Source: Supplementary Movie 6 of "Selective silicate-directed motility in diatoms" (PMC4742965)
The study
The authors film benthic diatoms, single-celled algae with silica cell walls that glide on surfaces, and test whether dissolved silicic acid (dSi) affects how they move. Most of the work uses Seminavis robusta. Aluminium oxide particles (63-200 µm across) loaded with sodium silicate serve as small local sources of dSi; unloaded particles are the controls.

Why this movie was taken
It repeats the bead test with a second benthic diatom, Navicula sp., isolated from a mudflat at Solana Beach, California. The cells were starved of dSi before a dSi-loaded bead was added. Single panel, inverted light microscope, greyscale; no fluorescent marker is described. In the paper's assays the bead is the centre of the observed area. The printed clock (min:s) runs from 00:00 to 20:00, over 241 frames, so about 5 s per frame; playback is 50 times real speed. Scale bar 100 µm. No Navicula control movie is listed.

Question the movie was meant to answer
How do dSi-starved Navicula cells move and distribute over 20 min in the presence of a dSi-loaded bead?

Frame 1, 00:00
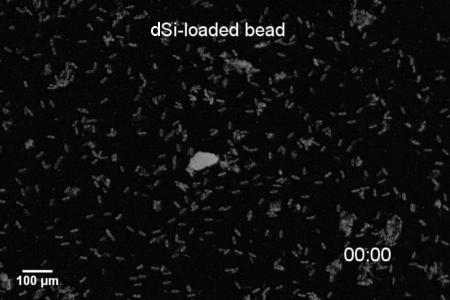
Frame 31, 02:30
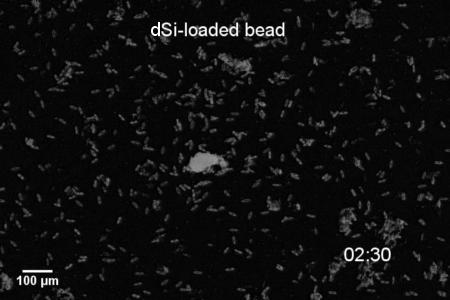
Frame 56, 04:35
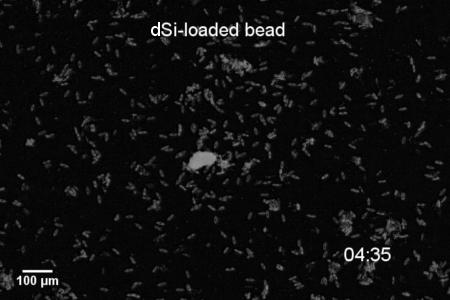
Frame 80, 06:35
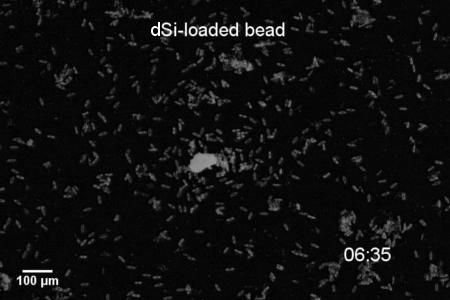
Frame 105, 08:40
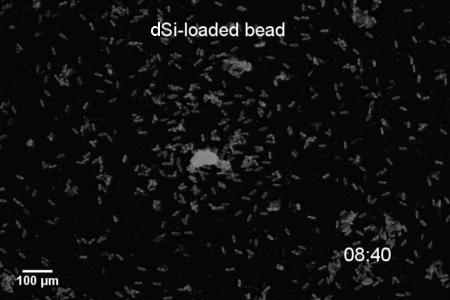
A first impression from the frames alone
Navicula gathers by an inward bias in gliding, without pointing at the bead or changing speed. Seen: the cells go from dispersed to a loose crowd, with cover within 100 µm of the bead about doubling. About three in five glides at 100-400 µm run inward, cell axes show no alignment with the bead direction, and moving cells glide at about 5 µm/s near and far. Known: raphid diatoms glide along their long axis and reverse, and Seminavis is reported to speed up near dSi. Inference: Navicula probably changes when it reverses or how long it runs, as in a run-and-reverse biased walk. That would be a different mix of chemotaxis and speed change from Seminavis. There is no Navicula control, so dSi is not proven as the cause.

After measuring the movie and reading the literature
Navicula finds silica by reversing less when approaching
In one movie, silica-starved Navicula cells crowd around a silica-loaded bead, and cells gliding away from it reverse about one and a half times as often as cells gliding toward it, without pointing at it; the paper proposed this kind of mechanism for another diatom, Seminavis, but no Navicula control shows that silica is the cue.

Three tests the claim needs could not be run: Navicula at an unloaded bead, silica-replete Navicula, and faster filming. What follows describes one movie and one bead; silica as the cue is untested for Navicula.

A diatom that glides only along its long axis cannot easily steer. To reach food it can choose when to back up. Here starved Navicula gather round a silicate-loaded bead: cover at 65-100 µm nearly doubles in 20 min while distant cover falls slightly. I detected single rods and measured displacement along each cell's axis, subtracting chance matches. Between 150 and 400 µm, 55-60% of glides run inward; sham centres give 49-52%. Cells do not point at the bead, though a weak turn at 250-400 µm is not excluded. Speed shows no trend with distance, although inward glides are faster in one bin. Inside 150 µm the inward bias is absent.

The reader's inferred step can be measured. At 150-400 µm, cells reverse in the next 5 s with probability 0.26±0.02 after an inward step (1,385 step pairs) and 0.40±0.03 after an outward one (1,086). On a 40-position grid over the first 15 min, a window chosen after seeing the time course, the bead has the largest difference; none of 39 sham positions matches it. Four of four quadrants agree in the first 10 min. Against this, the bias is gone in the last 5 min, one quadrant then runs the other way, and tangential headings, which should be equal, differ by 0.06±0.035.

Seminavis shows the same bias in two of two dSi movies: 0.49 v 0.10 in Movie 5 early on, 0.23 v 0.08 in Movie 3. Control Movie 4 is flat. Control Movie 2 is not clean: it shows the bias in its first 200 s (0.40 v 0.18), and Movie 3 exceeds it overall by only about 1.7 errors.

So run-and-reverse bias is supported as behaviour. The proposed contrast with Seminavis is not: both show the bias, and my method does not firmly recover the Seminavis speed-up, which the paper places next to the bead, where Navicula is too crowded to measure.

The paper already concludes that Seminavis does not turn toward dSi but persists longer up the gradient, a biased random walk; for Navicula it reports accumulation only. What remains new is a direct reversal measurement, in a second genus, with a hint that outward runs are also cut short. That is a new case of a known kind. Fast filming of Navicula at loaded and unloaded beads would decide it.

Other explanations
1. Steering toward the bead. Against: no radial alignment, moving cells slightly tangential. For: 1.7±0.7 deg/5 s turn at 250-400 µm. About 5% as main cause.
2. Speed change or trapping near the bead alone. Against: bias in direction and reversal exists 150-400 µm away at similar speed. For: inward glides faster in one bin; retention inside 100 µm could not be measured. About 10% as main cause.
3. Biased starting from rest with equal reversal rates. Against: rates differ. Possible addition; not tested separately.
4. Tracking or density artefact. Against: chance matches subtracted, 0 of 39 shams as large, control Movie 4 flat. For: tangential difference 0.06, early bias at control Movie 2. About 5%.
5. A response to the bead, pH, sodium or trails of other cells rather than dSi. Not testable in Navicula. For: control Movie 2's early bias (first 200 s). Against: control Movie 4 and the paper's unattractive control beads, all Seminavis. About 25%.
6. A species difference in speed response. Not shown. In Seminavis Movie 3 my method gives a noisy change near the bead (3.3-3.4 µm/s at 150-450 s, 2.6 later, first 150 s unusable; moving share 0.21 to 0.77), so it is not a firm positive control.

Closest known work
Nearest: PMC4742965 (opened; source). Same cue and proposed rule, in Seminavis, inferred from pooled persistence. Left as new: reversal rates split by inward and outward heading, and any motion analysis of Navicula.
PMC6460271 (opened, passages): Seminavis to phosphate beads, taxis plus speed increase; no reversal statistics in the passages read.
PMC6331598 (opened, passages): Seminavis to silicate and pheromone by chemotaxis and chemokinesis; no heading-split reversal rate in the passages read.
PMC11962607 (opened, passages): glide/stop/pivot/reverse model in five raphid diatoms including Seminavis; no gradient and no Navicula data in the passages read.
PMC8390861 (abstract only): Salmonella switches less, so runs longer, up an attractant gradient.

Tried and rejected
Whole-frame phase correlation as the only drift test (labels dominate it), so static clumps were checked. Ordinary frame-to-frame linking was avoided because cells move about a body length per frame in a crowd. Estimates inside 100-150 µm were too noisy to use. A test of the Seminavis speed-up as positive control was inconclusive. Movies 4 and 5 were decoded at 10 s, so their rates are not compared numerically with the 5 s ones. In Movie 5 the reversal bias persists at 10-25 min (0.30 v 0.47) and is gone at 25-60 min (0.26 v 0.26), in line with the paper's 25 min. Movie 1 was not opened. Pixel scale was 30 px per 100 µm in early calls and 29 px by measurement; conclusions do not change.

